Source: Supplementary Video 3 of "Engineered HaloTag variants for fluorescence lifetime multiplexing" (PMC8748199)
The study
The authors engineer variants of the self-labelling protein HaloTag7 that change the brightness and fluorescence lifetime of a bound rhodamine dye, so that several tagged proteins can be told apart with one dye in one spectral channel.

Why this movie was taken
It tests one of three versions of a lifetime-based Fucci cell-cycle sensor, LT-Fucci(SCA). Living human U-2 OS cells stably express HaloTag7 fused to a geminin fragment (hGem) and HaloTag9 fused to an hCdt fragment; the fragments are degraded at different cell-cycle stages. Both tags carry the same dye, MaP618-CA (1 µM, left in the medium). Single-panel FastFLIM view: colour gives the average photon arrival time per pixel, from green (short, about 3.1 ns, HaloTag7-hGem) to orange (long, about 3.7 ns, HaloTag9-hCdt), with intermediate colours for mixtures. By design, hCdt marks G1 and hGem marks S, G2 and M. One frame every 12 min, 0 to 1428 min (clock printed). Scale bar 50 µm.

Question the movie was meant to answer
How do the lifetime colour and signal of individual cells behave over about 24 h, and can they be used to follow the cell cycle?

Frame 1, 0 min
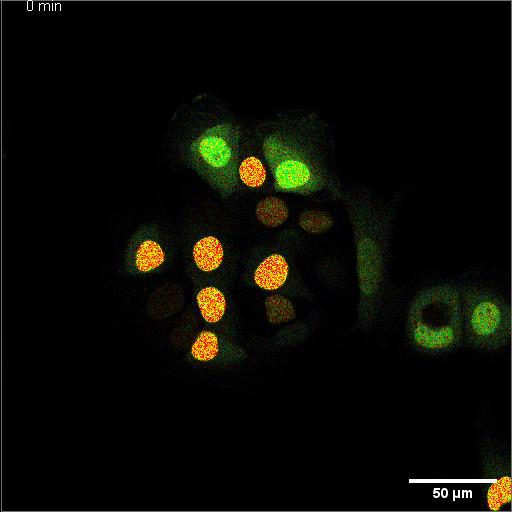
These human U-2 OS cells report their cell-cycle position through two fragments destroyed in alternation. In other Fucci work, the ubiquitin ligase APC/C-Cdh1 removes geminin fragments from late mitosis through G1, while SCF-Skp2 and CUL4-Ddb1 remove Cdt1 fragments of the SCA type as cells enter and pass through S phase. Here one dye labels both, so photon arrival time shows which fragment dominates and intensity roughly how much is present. The movie asks whether single cells switch between these states in the expected order: hCdt rising in G1, giving way to hGem, then resetting after division.

The population starts asynchronous. Six strongly labelled nuclei in the island, and one at the field edge, have long lifetimes, so they hold mostly HaloTag9-hCdt and read as G1. Two cells at the island's top and a pair beside it have short lifetimes, meaning hGem has accumulated and they are in S or G2; their intact interphase nuclei argue against mitosis. hGem also spreads into their cytoplasm, whereas hCdt stays tightly nuclear. One of the pair has a nucleus pressed into a crescent, probably by a large vacuole. Several dim nuclei with long or mixed lifetimes may be early in G1, near the G1/S switch or simply low expressors; only following them can tell.

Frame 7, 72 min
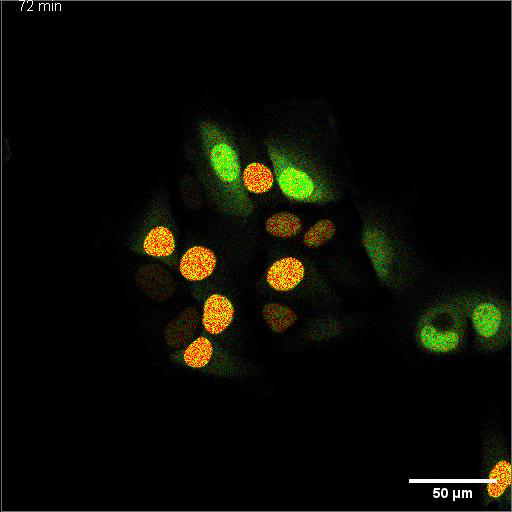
No cell switches state or divides in these 72 minutes. That is expected, because a U-2 OS cycle lasts about a day and each phase several hours. The strongly labelled G1 nuclei keep their long lifetimes, so hCdt is not yet being cleared, and the top hGem cells stay in S or G2 with intact nuclei.

The clearest trend is in the nuclei that do not saturate the display. The two neighbouring nuclei below the top G1 cell brighten about one-and-a-half- to twofold while staying long-lifetime. They may be accumulating hCdt early in G1, which argues against their being cells clearing it at S entry. But the short-lifetime cells beside the island also gain roughly a quarter to a half, so part of the rise is probably shared by both reporters: dye left in the medium may still be labelling the tags, or the focal plane may be settling. The adjacent pair could be recent sisters, but no division was recorded.

The cells also crawl and reshape: the top-left hGem cell elongates, and the slender cell beside the island shortens, which may concentrate its hGem signal without new synthesis. The presumed vacuole shrinks, yet its nucleus stays crescent-shaped.

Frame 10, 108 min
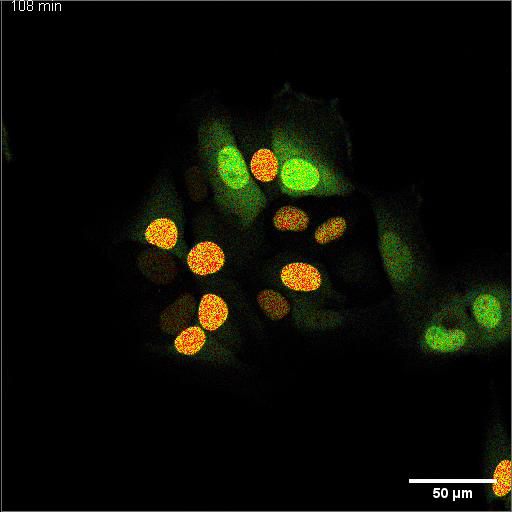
The cells stay in their cell-cycle states, but the top-left hGem cell changes how its reporter is distributed. Its nucleus fades and shows darker patches, probably nucleoli, while its cytoplasm brightens, yet the lifetime stays short. hGem is therefore not being replaced by hCdt. Export or weaker nuclear retention late in G2 could explain this, as could the cell changing shape or focal height. The nuclear outline remains intact, so this is not yet mitosis.

The two neighbouring nuclei below the top G1 cell brighten a little further and stay long-lifetime, which strengthens the case for hCdt build-up in G1. The strongly labelled G1 nuclei show no sign of hCdt clearance.

The top-right hGem cell spreads a broad, ruffled edge into the open space, so S/G2 cells remain motile. The slender cell widens and its signal thins, supporting a shape effect on its brightness. The presumed vacuole shrinks further, and its indented nucleus begins to open out.

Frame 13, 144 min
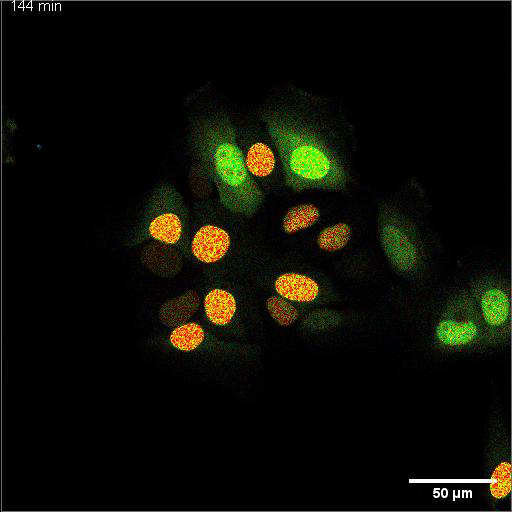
No cell divides or switches phase in these 36 minutes. The strongly labelled G1 nuclei stay bright and long-lifetime, so their hCdt is still protected from S-phase degradation.

The top-left hGem cell stays short-lifetime, and its nucleus loses no more signal to the cytoplasm. Its nucleoli remain visible as dark patches while it spreads a thin edge outward. This weakens my suggestion of late-G2 export; a change in cell shape or focal height now seems as likely.

The two neighbouring nuclei below the top G1 cell stop brightening, and the outer one even dims slightly as it rounds out. hCdt build-up has therefore paused, or the spreading nucleus has diluted it.

Below the central G1 nucleus, a faint short-lifetime cell now shows a distinguishable oval nucleus. It may be starting to accumulate hGem, but the signal is weak and focus could explain it. The crescent-shaped nucleus fills out to a shallow bean shape, as expected if the presumed vacuole presses on it less, and it keeps its hGem.

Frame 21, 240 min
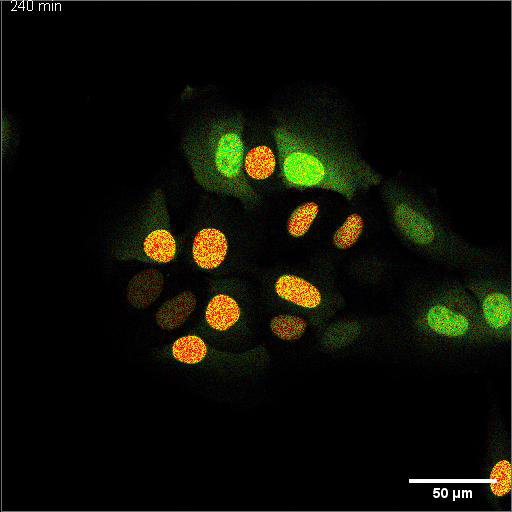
No cell divides, and none of the strongly labelled cells switches phase. After four hours the bright G1 nuclei still hold their hCdt and the hGem cells remain in S or G2, so both reporter states are stable for hours in interphase.

The two neighbouring nuclei below the top G1 cell are brighter again while staying long-lifetime, which fits continued hCdt build-up in G1. They have become more elongated, but their area does not shrink, so concentration by narrowing is a weak explanation. Since 0 min, however, dim nuclei of both reporter states have brightened, including the slender hGem cell and the faint short-lifetime cell, so continued dye labelling or a focus change could still account for part of it.

The faint nucleus beneath the top-left hGem cell is still visible at 156 min, loses about half its signal by 168 min and is close to background by 192 min. Its neighbours stay sharp, so it could have cleared its little hCdt at S entry, with too little hGem to see; moving out of focus is also possible. The faint short-lifetime cell below the central G1 nucleus keeps its visible oval nucleus, only modestly supporting early hGem accumulation.

Motility continues across phases: the top-right hGem cell extends toward the slender cell, and the bean-shaped nucleus moves closer to the island.

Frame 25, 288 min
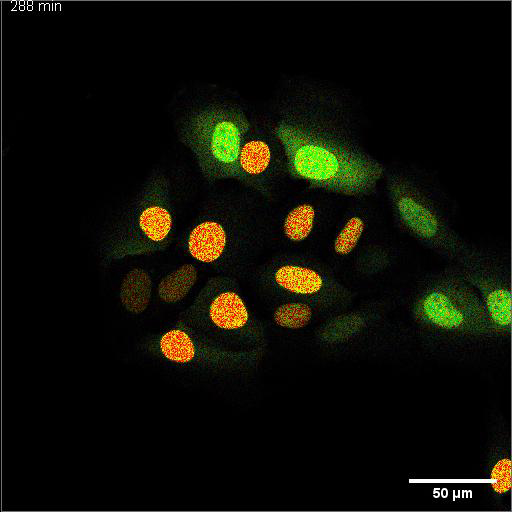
No cell divides or switches phase in these 48 minutes. The strongly labelled G1 nuclei keep their long lifetimes and brightness, so hCdt degradation has not begun in any of them.

The top-right hGem cell draws its signal-rich cytoplasm into a more compact band beside the nucleus, leaving only a faint broad lamella, and both compartments look somewhat brighter. Continued hGem synthesis in S/G2 could contribute, but a thicker cell body would also put more dye in the focal plane. Its smooth, intact nucleus and spread shape give no sign of mitotic entry.

The inner of the two neighbouring nuclei below the top G1 cell widens again with little loss of brightness. Simple concentration by narrowing therefore does not explain its earlier rise, but this cannot separate hCdt synthesis from continued dye labelling. The outer one stays slender.

The faint short-lifetime cell below the central G1 nucleus does not brighten, which weakens my suggestion of early hGem build-up. The paired dim nuclei at the lower left also stay dim as they shift and turn, so low expression becomes a more plausible explanation for them.

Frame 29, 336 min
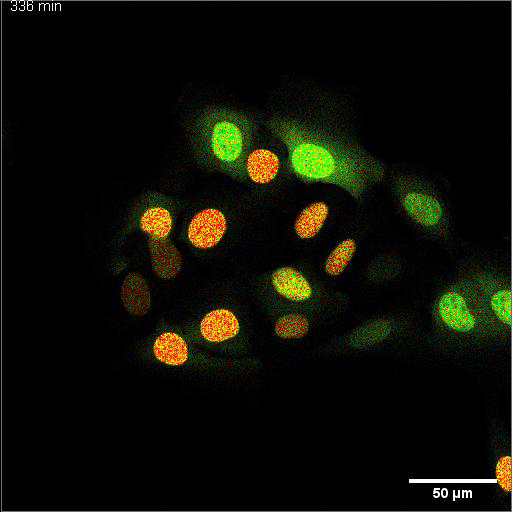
The central G1 cell makes the first clear phase switch: it is losing hCdt and probably entering S phase. Over these 48 minutes its nucleus shifts steadily from long to mixed lifetime and ends visibly dimmer, while neighbouring G1 nuclei stay bright and long-lifetime. hGem build-up alone would shorten the lifetime but should not dim the nucleus, so net hCdt loss best explains both changes. Known SCF-Skp2 and CUL4-Ddb1 activity would do this, the latter coupled to DNA replication. As hCdt falls, the short-lifetime hGem pool contributes more of the remaining photons, whether or not hGem has begun to rise. The nucleus also becomes smaller and rounder, so a focus change may add to the dimming but would not explain the lifetime shift. It already looked slightly shorter-lived than its neighbours at 288 min, so my statement that no degradation had begun was probably too firm.

The other strongly labelled cells keep their states, and none divides. One dim nucleus at the lower left migrates up against the left G1 nucleus without brightening, still consistent with low expression.

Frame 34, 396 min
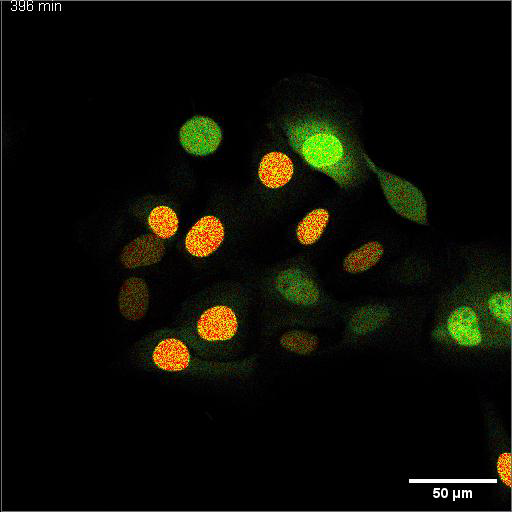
Two cells that had accumulated hGem now enter mitosis, the first direct sign in this movie that the short-lifetime state leads to division. The top-left cell keeps an intact nucleus until 372 min. By 384 min its hGem fills the whole contracting cell, and at 396 min it is a smooth sphere. The nuclear envelope has therefore broken down and released nuclear hGem, while rounding, known to make room for the spindle, follows within minutes. The slender cell loses its nuclear boundary by 396 min and retracts, leaving a thin tether. Both remain visibly short-lifetime, as expected before APC/C-Cdh1 destroys hGem. The first cell was probably in G2 earlier, though this does not prove hGem export.

The central cell completes its switch: its nucleus becomes short-lifetime but dim, with visible nucleoli. Rapid hCdt loss thus exposes a small hGem pool rather than a large new one, fitting early S phase. The nucleus below it, and the outer of the neighbouring pair, dim while staying mostly long-lifetime; early hCdt loss or flattening could explain this.

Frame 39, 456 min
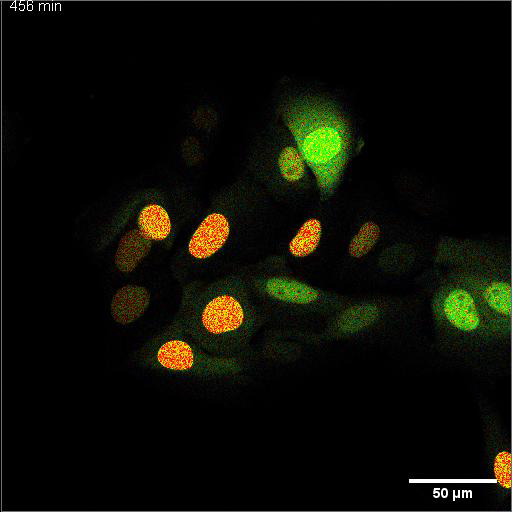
Both mitotic cells divide and destroy their hGem as they do so, resetting the sensor. The top-left cell elongates and pinches at 408 min while still bright; by 420 min its two daughters have lost most of their signal. The slender cell rounds fully at 408 min and is a dim, cleaving pair by 432 min. Partitioning and flattening cannot easily explain such loss within a frame or so, whereas APC/C-driven degradation after chromosome segregation can. The top-left daughters then show faint, long-lifetime nuclei, so residual or newly made hCdt now dominates in early G1. The slender cell's daughters almost vanish, showing that a newborn cell can be nearly unlabelled.

The top G1 cell now probably enters S: from about 420 min its nucleus shortens in lifetime, then dims, as hCdt is cleared. The nucleus below the central cell loses nearly all its long-lifetime signal, favouring hCdt loss over flattening. The central cell itself brightens at short lifetime, consistent with hGem accumulating after its switch, although its narrowing nucleus may concentrate the signal.

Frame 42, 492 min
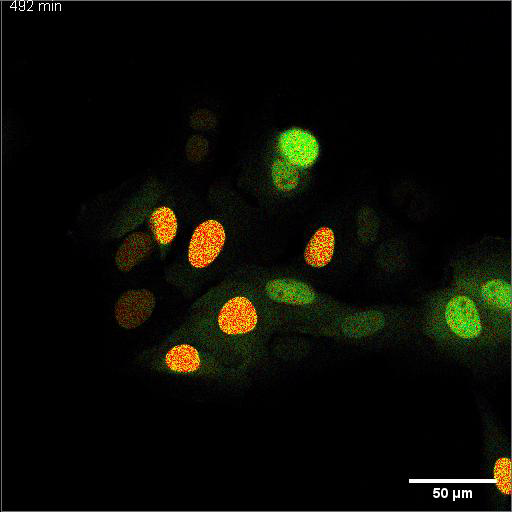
The last of the hGem cells at the island's top enters mitosis, the third to do so from the short-lifetime state. Its nucleus is still distinct at 468 min. By 480 min hGem fills a cell that is still teardrop-shaped, and by 492 min the cell is a smooth sphere. The nuclear barrier therefore fails before rounding finishes, all within two frames. hGem remains strong, as expected before APC/C activation at anaphase.

Beside it, the top G1 cell completes its switch: its nucleus is now mainly short-lifetime, dim and shows nucleoli, matching the central cell's earlier path into S. The outer of the neighbouring pair also loses nearly all its long-lifetime signal and shifts shorter, so hCdt degradation now explains its earlier dimming better than flattening. Its inner neighbour stays bright and long-lifetime; if they are sisters, they differ in G1 length.

The top-left daughters become slightly clearer at long lifetime, perhaps from early hCdt build-up.

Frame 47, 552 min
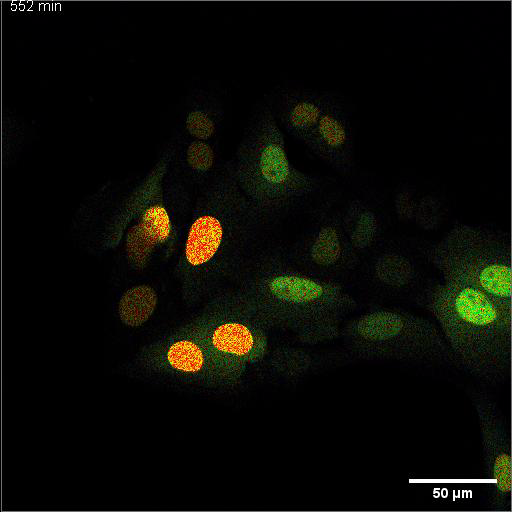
The third mitotic cell divides and resets its sensor. It is still a bright sphere at 504 min and two separate daughters at 516 min, dimmer but short-lifetime. By 540 min they have lost most of that hGem, and small nuclei of mixed to long lifetime appear. hGem loss therefore continues for 12-24 min after the daughters separate, consistent with APC/C activity persisting from anaphase into G1. The residual label is probably inherited or new hCdt plus remaining hGem.

The inner neighbouring nucleus now clears hCdt, probably entering S: mixed at 528 min, it is dim and mainly short-lifetime by 552 min. It trails its outer neighbour by only about an hour, so their G1 lengths would differ little if they are sisters. The field-edge G1 cell also shifts to mixed lifetime and dims.

The top-left daughters brighten slightly, and faint long-lifetime nuclei emerge where the slender cell divided, suggesting early hCdt build-up. The other bright G1 nuclei keep their hCdt.

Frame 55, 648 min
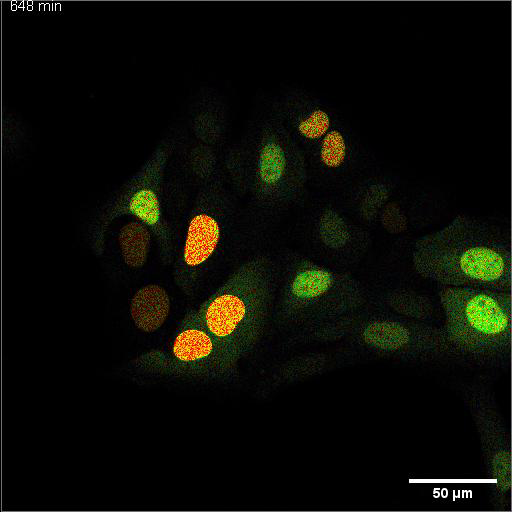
The left G1 cell now clears its hCdt and probably enters S phase. Its nucleus passes from long to mixed lifetime by 600 min and is mainly short-lifetime by 648 min. It stays brighter than the central cell did just after its switch, so the hGem pool exposed by hCdt loss is larger here, through higher expression or faster accumulation. The field-edge cell also completes its switch, ending dim and short-lifetime. The central cell brightens further, but its rounder nucleus may concentrate hGem.

The daughters of the third division brighten strongly at long lifetime, good evidence for new hCdt accumulating in G1. The top-left daughters instead fade together from about 588 min, only three hours after division, leaving faint, shorter-lifetime nuclei. Early S entry is possible, but flattening with background contributing more could look similar, so their earlier brightening does not prove sustained hCdt build-up.

The remaining bright G1 nuclei and the dim lower-left pair stay long-lifetime; the pair's persistence still favours low expression.

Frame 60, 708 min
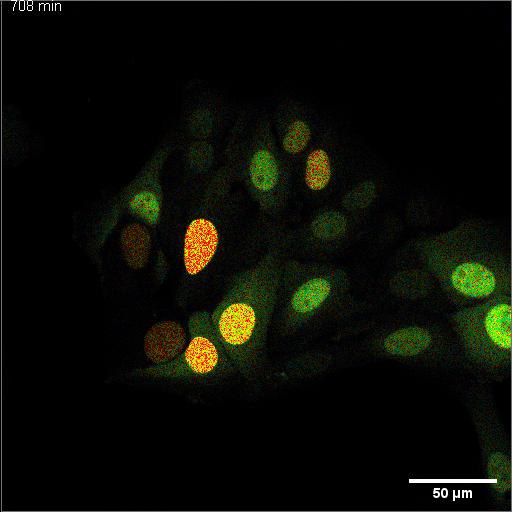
The G1 pool shrinks further as more cells begin to replace hCdt with hGem. Of the two adjacent bright G1 nuclei, the upper one shifts steadily to a mixed lifetime and its lower neighbour begins the same shift. Both stay bright, so partial hCdt loss may be masked by rising hGem, or by saturation of the display. The left G1 cell dims further and is now clearly short-lifetime, as hCdt clearance nears completion.

The third division's daughters peak and then lose hCdt: from about 684 min both dim towards a mixed lifetime, the upper one faster. That is roughly three hours after division, the same delay as in the top-left daughters, which strengthens real hCdt loss over flattening. A short G1 with early S entry is the simplest reading, though there is no independent DNA-replication marker.

The nucleus at the lower right of the central cell brightens at short lifetime, consistent with hGem accumulation. The remaining bright G1 nucleus and the dim lower-left pair stay long-lifetime.

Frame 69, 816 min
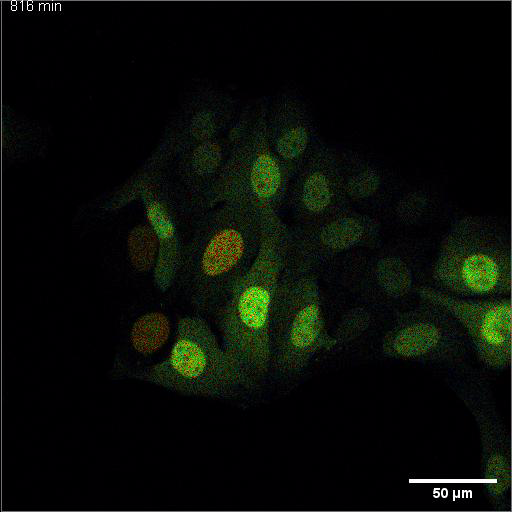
The island's last strongly labelled G1 cell begins to lose hCdt, and the two adjacent G1 cells finish their switch, so much of the population is now probably in S phase. The last cell's nucleus dims clearly by 744 min while still long-lifetime, then drifts towards a mixed lifetime by 816 min. It also rounds and widens, so flattening may add to the dimming. Of the adjacent pair, the upper nucleus is mainly short-lifetime by 768 min and the lower by about 816 min. Both dim and reveal nucleoli, confirming net hCdt loss, yet stay bright at short lifetime, so their hGem pools are larger than in most earlier switchers.

The third division's daughters also finish clearing hCdt, the lower around 744 min, supporting a G1 of only three to four hours.

The dim lower-left pair remains long-lifetime. Low expression explains the dimness, but not the absence of a switch over 13 hours; a prolonged G1 or quiescence is possible. No cell divides.

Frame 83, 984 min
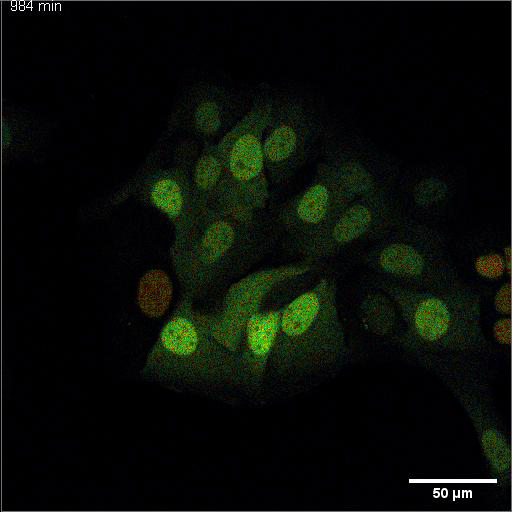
The two strongly hGem-labelled cells at the field's edge, the pair that began beside the island, enter mitosis and return to G1. The lower, once the crescent-nucleus cell, contracts to a smooth, evenly filled body at 828 min and largely slides out of view. The upper keeps a nucleus until 828 min, blurs by 840 min and is a smooth sphere at 852 min; a dim small body is left there at 876 min. Small round long-lifetime nuclei then emerge, four of them by 984 min. hGem destruction at mitotic exit followed by hCdt build-up explains this, although the splitting itself falls at the field edge, so the pairing of daughters is not certain. Both cells had been short-lifetime since the start, so S and G2 lasted at least about 14 hours in them.

The island's last strong G1 cell completes its switch: mixed by 876 min and mainly short-lifetime from about 924 min, its dim nucleus now shows nucleoli. hCdt clearance thus takes two to three hours here, whereas hGem loss at division took minutes. Several other dim short-lifetime nuclei brighten gradually, as expected if hGem accumulates through S phase.

In the dim lower-left pair, the upper nucleus fades from about 912 min, loses more than half of what remains between 924 and 936 min, and is gone by 960 min. Its neighbours stay sharp and equally bright, so fast hCdt clearance with too little hGem to see is a fair reading, though focus loss is possible. Its partner stays long-lifetime, still compatible with prolonged G1.

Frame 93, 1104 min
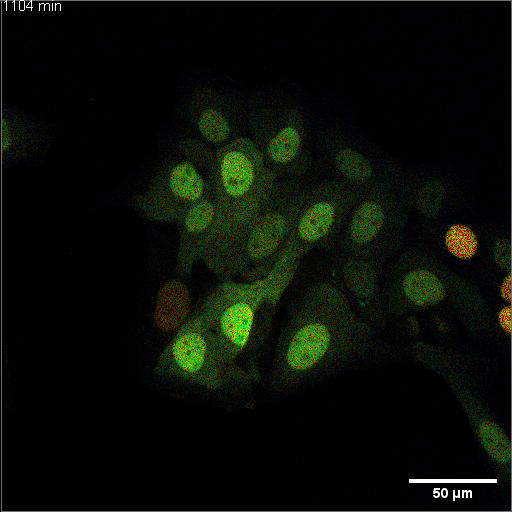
Another hGem cell, beside the faint nucleus on the island's right, enters mitosis and resets the sensor within about an hour, this time fully in view. Its nucleus is distinct at 1044 min. By 1068 min hGem fills the still-angular cell, so the envelope has opened before rounding. The cell is compact at 1080 min, and by 1104 min two small, very dim nuclei with longer lifetimes remain. As in the earlier divisions, APC/C-driven hGem destruction best explains this, leaving mostly residual or new hCdt.

At the field edge, three of the four newborn nuclei brighten at long lifetime, supporting hCdt build-up in G1. The fourth appears to dim and shift shorter between 1080 and 1104 min. That suggests hCdt clearance after another short G1, about four hours after the edge cells divided, although crossing cells could confuse its identity.

The persistent long-lifetime nucleus at the island's left dims by less than a fifth without shifting shorter, so hCdt falls a little or it leaves focus; S entry is not shown. The bright hGem cells below remain in S/G2, crawling with intact nuclei.

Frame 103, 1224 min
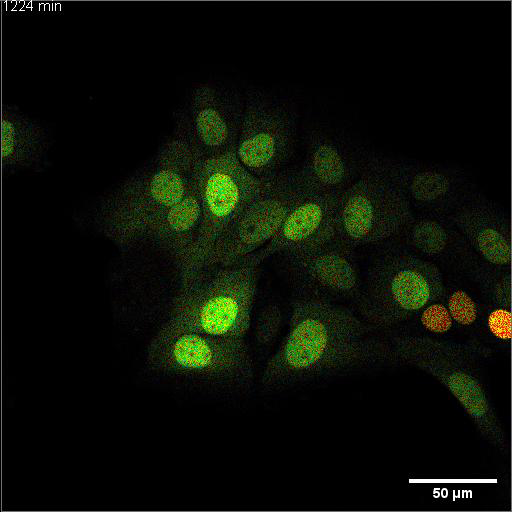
The two daughters of the latest division build up hCdt and settle into G1. Both are faint at 1104 min, clearly long-lifetime by 1128 min and brighter still by 1224 min. This much new signal favours synthesis over residual hCdt alone.

The older newborns at the field edge now leave that state. The innermost is bright and long-lifetime at 1140 min but dim and shorter-lifetime by 1164 min. One at the edge loses its signal over the same interval, although it may partly have left the field, while another stays bright. This supports another short G1, about five hours from the division. It also shows that hCdt clearance can take under half an hour, so the two to three hours I inferred earlier is not general.

The persistent long-lifetime nucleus at the island's left regains its brightness by 1128 min, so its earlier dip was probably focal. It then fades fast: about half its signal goes between 1176 and 1188 min, and little is left by 1212 min, while nearby nuclei keep their brightness and outlines. That pace matches hCdt clearance in the newborns, so a late S entry in a cell with too little hGem to see is plausible; focus loss or cell damage cannot be excluded, and no hGem replaces the signal. The strong hGem cells keep intact nuclei in S/G2; one retracts its long extension. No cell visibly divides.

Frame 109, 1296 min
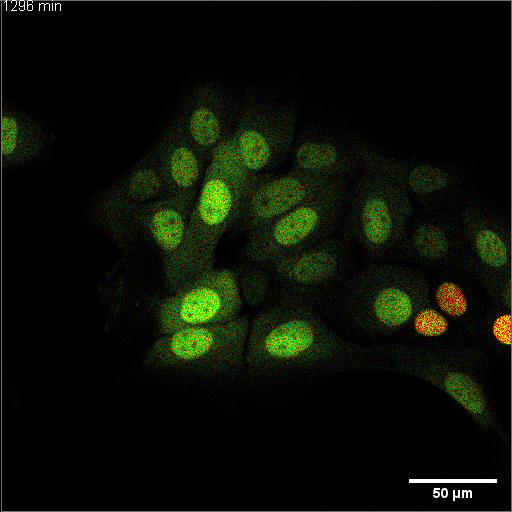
The daughters of the latest division go deeper into G1, still gaining hCdt about three hours after division. Both nuclei brighten at long lifetime, the lower one more, so continued synthesis without S-phase degradation is the likeliest reading. The third division's daughters had begun losing hCdt by about this age, so these two could have a somewhat longer G1. The bright field-edge nucleus also holds its hCdt.

Everywhere else hGem persists, and no cell switches phase or divides. The large nucleus at the island's lower edge brightens, but it also narrows from about 1260 min, so compaction may contribute alongside hGem accumulation. Its upper-left neighbour gathers short-lifetime cytoplasm around an intact nucleus; this suggests a thicker cell body rather than mitotic entry.

The cells meanwhile rearrange: of the two touching nuclei at the island's left, one squeezes upward past the other, becoming slender during passage and fuller afterward. Both keep their hGem, so this deformation does not disturb the cell-cycle readout.

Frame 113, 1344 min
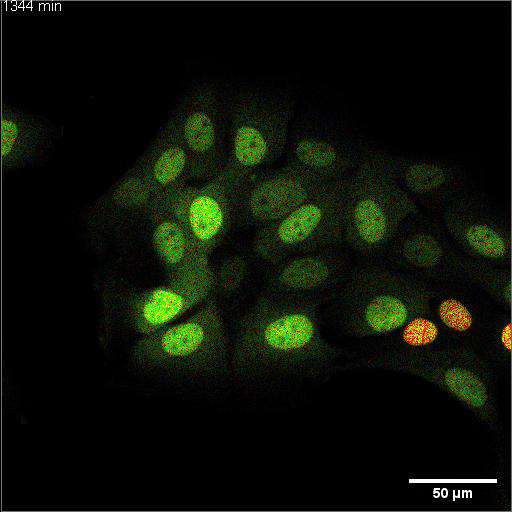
The two G1 daughters of the latest division still hold strong long-lifetime hCdt about four hours after separating. The third division's daughters had already begun losing theirs by three hours, so this pair's longer G1 is now better supported and G1 length clearly varies between families. With no lifetime shift in either nucleus, S-phase degradation has probably not begun. The field-edge G1 nucleus also keeps its hCdt while sliding out of view.

No cell divides or switches phase. The cell at the island's lower left that had gathered cytoplasm around its nucleus spreads toward the bright hGem cell above, closing the gap between them, and its nucleus then moves about 20 µm outward, leaving cytoplasm trailing behind. That supports a change in cell shape rather than mitotic entry. Its nucleus brightens somewhat, but compaction or focus could contribute. The bright cell above also keeps an intact, short-lifetime nucleus, consistent with continuing S/G2.

